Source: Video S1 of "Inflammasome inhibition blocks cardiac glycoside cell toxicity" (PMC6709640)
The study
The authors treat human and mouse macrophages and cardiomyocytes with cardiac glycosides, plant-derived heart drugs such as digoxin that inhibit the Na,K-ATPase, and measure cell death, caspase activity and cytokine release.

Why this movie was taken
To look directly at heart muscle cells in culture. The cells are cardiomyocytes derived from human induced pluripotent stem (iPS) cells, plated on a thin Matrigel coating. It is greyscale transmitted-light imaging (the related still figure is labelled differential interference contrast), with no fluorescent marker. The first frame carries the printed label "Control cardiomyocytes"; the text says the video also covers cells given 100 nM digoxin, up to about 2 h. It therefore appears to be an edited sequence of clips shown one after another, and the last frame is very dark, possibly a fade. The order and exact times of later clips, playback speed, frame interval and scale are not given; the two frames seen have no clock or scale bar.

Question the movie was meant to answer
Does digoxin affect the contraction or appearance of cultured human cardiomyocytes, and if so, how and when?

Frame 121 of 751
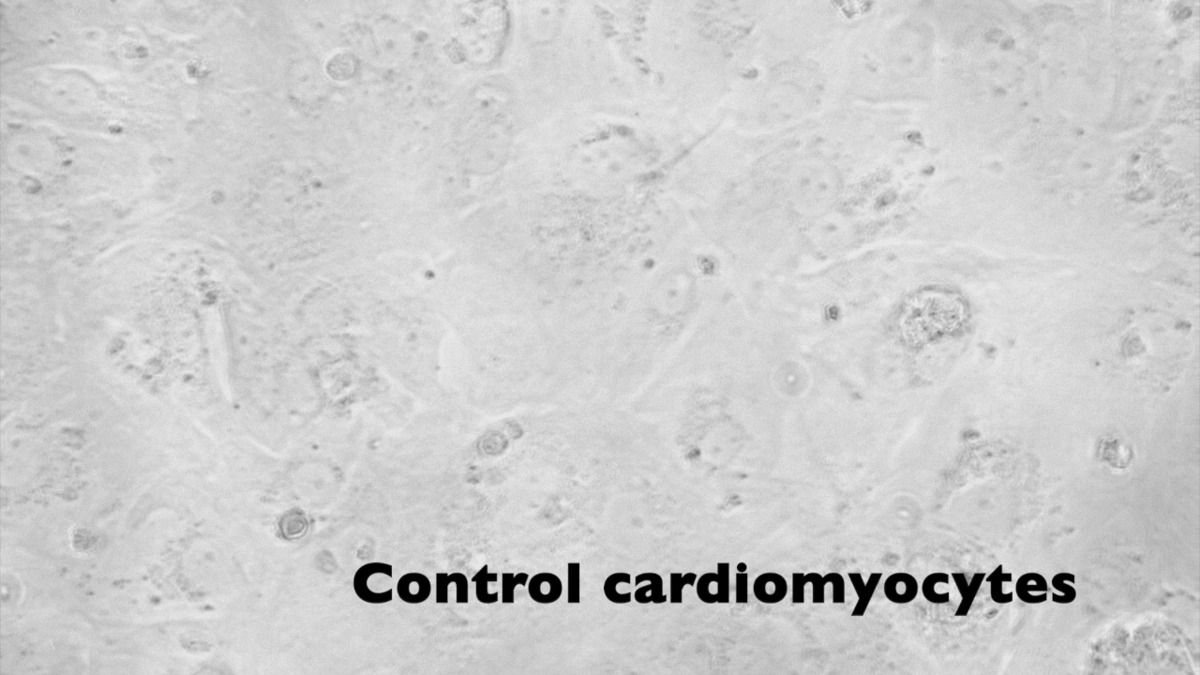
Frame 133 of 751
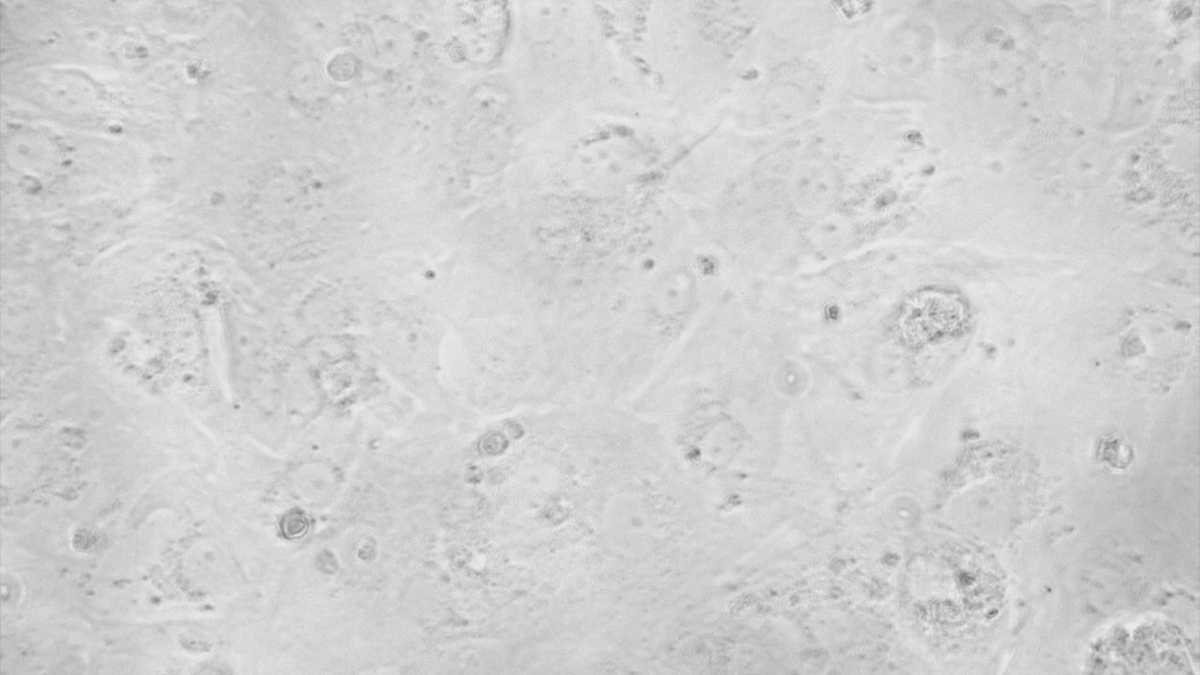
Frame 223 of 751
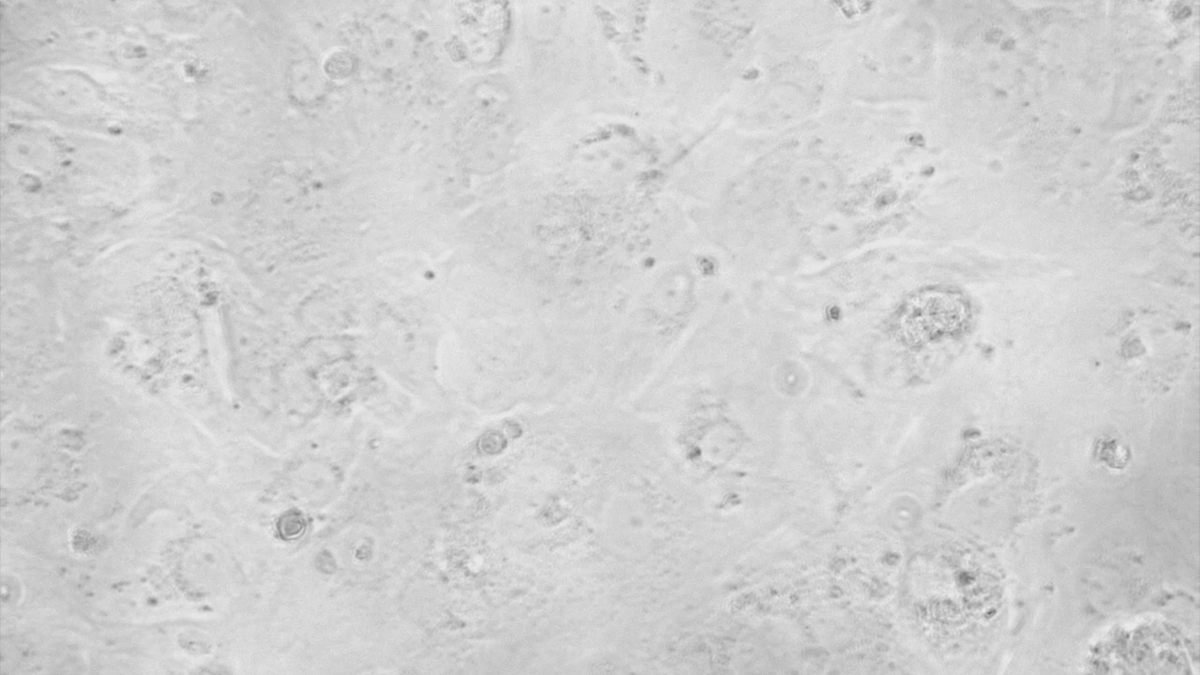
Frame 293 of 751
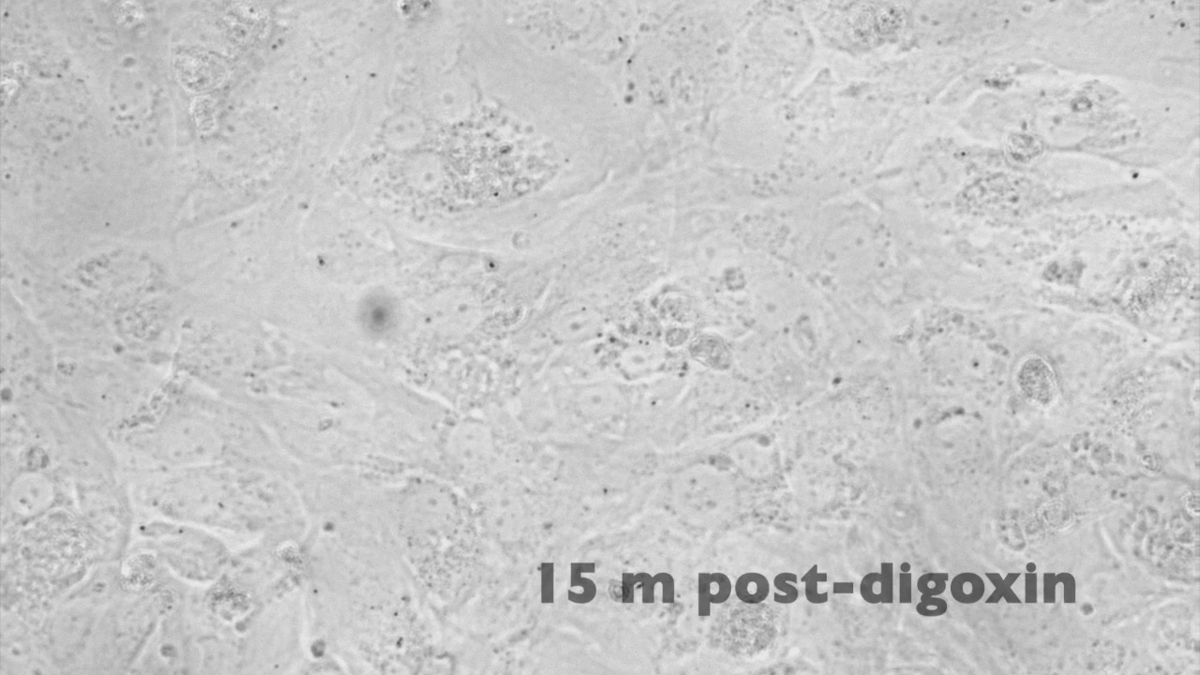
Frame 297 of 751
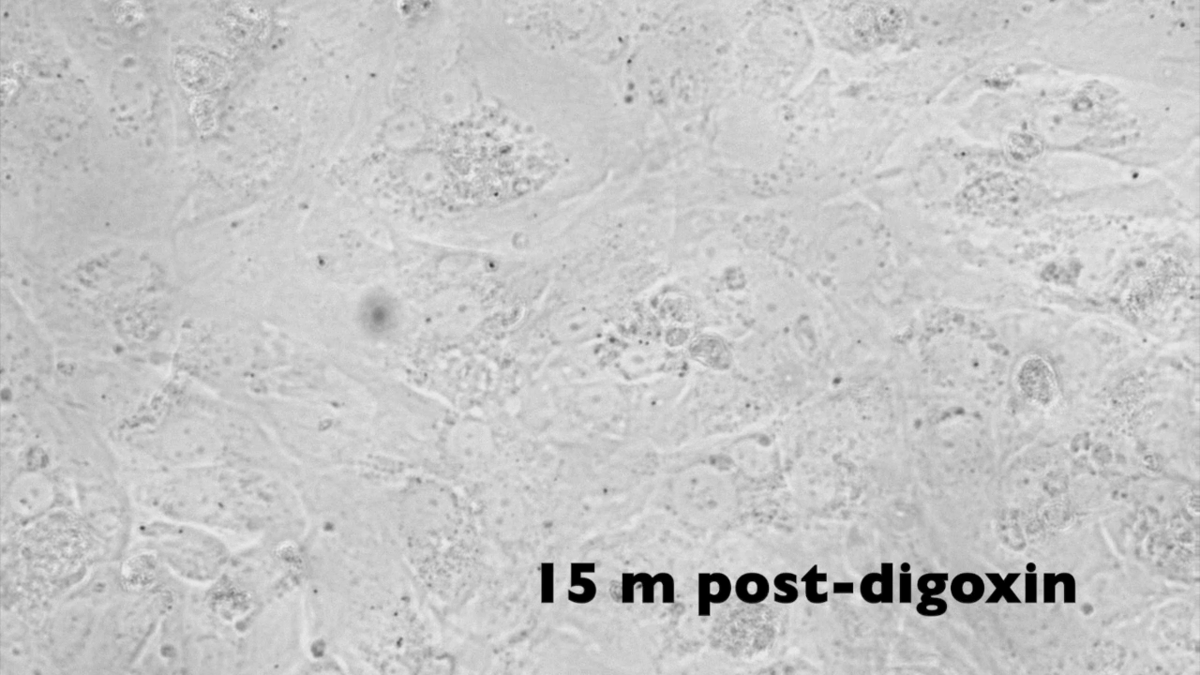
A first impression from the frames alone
Shared beat and shared pause give way to cell-sized, unsynchronised contraction by the 15 min label. Control cells start moving together within about four frames, near 87 and again near 217, with a motionless pause between. In the clean 15 min frames (about 273-481) and 2 h frames (about 513-721), no common onset or common rest was found, and movements match only within about a cell's width. The 15 min field looks crowded and joined, with no obvious gaps, so missing neighbours do not easily explain the lost synchrony. Known biology predicts calcium loading after pump block. That could cause spontaneous release in each cell, while reduced gap-junction coupling or competing pacemakers could look the same. Each label shows a different field, so a well that was already unsynchronised is not excluded.

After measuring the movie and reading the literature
Heart cells stop beating together under digoxin
In the one untreated field the human heart cells contract and rest together, whereas in the one field filmed 15 minutes and the one filmed 2 hours after digoxin they move in cell-sized patches that never all rest at once, which is what the authors already say the video shows.

What cannot be tested comes first. The movie has one field per condition, each a different field, with no time-matched vehicle and no calcium, voltage or coupling record. It can show how motion is organised in three fields, but not why.

A healthy sheet of heart muscle cells acts as one tissue: an impulse crosses cell junctions and the cells shorten together. The single control field does this. Of its moving sites, 187 of 205 reach peak speed within four frames of frame 87 and 192 of 203 within four frames of frame 219, with a common rest between. All 210 sites follow the distant part of the field. The clip contains two onsets, so only one full cycle.

The single fields at 15 min and 2 h are different. Only 20 and 35 of 210 sites follow the distant field, and 61 and 2 of 15,586 distant pairs agree strongly, against 14,929 in the control. No frame (0 of 82 and 0 of 103) shows a common rest, although 205 of 210 sites move at some time in each. Agreement drops to about 0.3 at 60-120 pixels and nearly vanishes beyond 300. Captions, drift, compression and repeated frames do not produce this.

Some measurements went against the first reader's wording. Synchrony is greatly reduced, not abolished: 20 and 35 sites exceed chance, and weak shared bursts occur, borderline at 15 min and clear at 2 h. One control patch twitches alone between beats. The 2 h clip lacks the repeated frames of the other clips, so its time base may differ. Three of 12 patches at 15 min hint at a travelling lag, nine do not, and none of 12 does at 2 h.

The likeliest cause is digoxin toxicity, about 75-80%, resting mainly on established pharmacology and the authors' own statement. Calcium-driven firing of separate cells and failed coupling with competing pacemakers would look alike here. A field or handling difference remains possible at about 20%.

The finding is not new. The source says that at 100 nM digoxin 'contractile frequency ... increased, and synchrony was lost across the culture (Video S1)'. All five figures were opened; only Figure 3A shows this experiment, as stills. The nearest independent paper, PMC13002374, reports irregular beating under digoxin in human stem-cell atrial cultures. What remains is a measurement of a result already stated.

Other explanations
1. Reduced conduction or coupling with competing local pacemakers. For: roughly cell-sized domains; some 15 min sites are fairly regular (CV 0.02-0.2, but only 3-5 peaks each). Against: weak shared bursts persist, though these may be mechanical pulling. About 35% given a digoxin effect; not separable from the main reading.
2. Re-entry or colliding wavefronts. For: 3 of 12 patches at 15 min show a lag gradient with R2>0.6 (3.2-5.5 frames per 100 px). Against: 9 of 12 do not, and 0 of 12 at 2 h; no front seen in speed maps. About 10-15% given a digoxin effect.
3. Field, well or handling difference (cooling, medium change) not caused by digoxin. For: visibly different field, no vehicle, n=1. Against: both treated fields agree and the authors report it. About 20%.
4. Imaging artefact. Drift or compression would add shared motion rather than remove it, and the same method finds synchrony at 210 of 210 control sites. Under 3%.

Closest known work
PMC6709640 (source, opened): states the same result from this same video; no motion measurement. 
PMC13002374 (opened at matching passages): nearest independent paper. Digoxin for 2 h raised beat irregularity in human iPSC atrial cardiomyocyte monolayers (8,388% at 100 nM), raised beat rate at 10 nM, and stopped some wells at 100 nM; combined GJA5 and ATP1A1 knock-down gave more heterogeneous, slower conduction. Same: drug, dose range, cell class. Differs: electrode arrays, atrial-like cells, timing irregularity rather than site-by-site motion; published 2026, after the source. 
PMC6062622 (opened by keyword): synchronised calcium release between myocytes; no glycoside passage found. 
PMC10364322 (opened, no digoxin or ouabain match). 
PMC8230150 (abstract only): ouabain increases gap-junction communication in MDCK epithelium. 
Left as new: only numbers (distance over which motion agrees; weak shared bursts) for a result already stated.

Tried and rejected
Frame differencing: dominated by repeated frames and compression peaks, replaced by displacement tracking. First left-right test at 15 min (r=0.53) was inflated by repeated frames; with all removed, 0.22-0.40. Travelling waves within patches: the 2 h half of the first test failed by picking one site ten times; repaired, 3 of 12 patches at 15 min and 0 of 12 at 2 h have R2>0.6, so no wave claim. Beat-rate comparison with the 2 h clip rejected because its time base may differ. Complete absence of shared motion rejected.

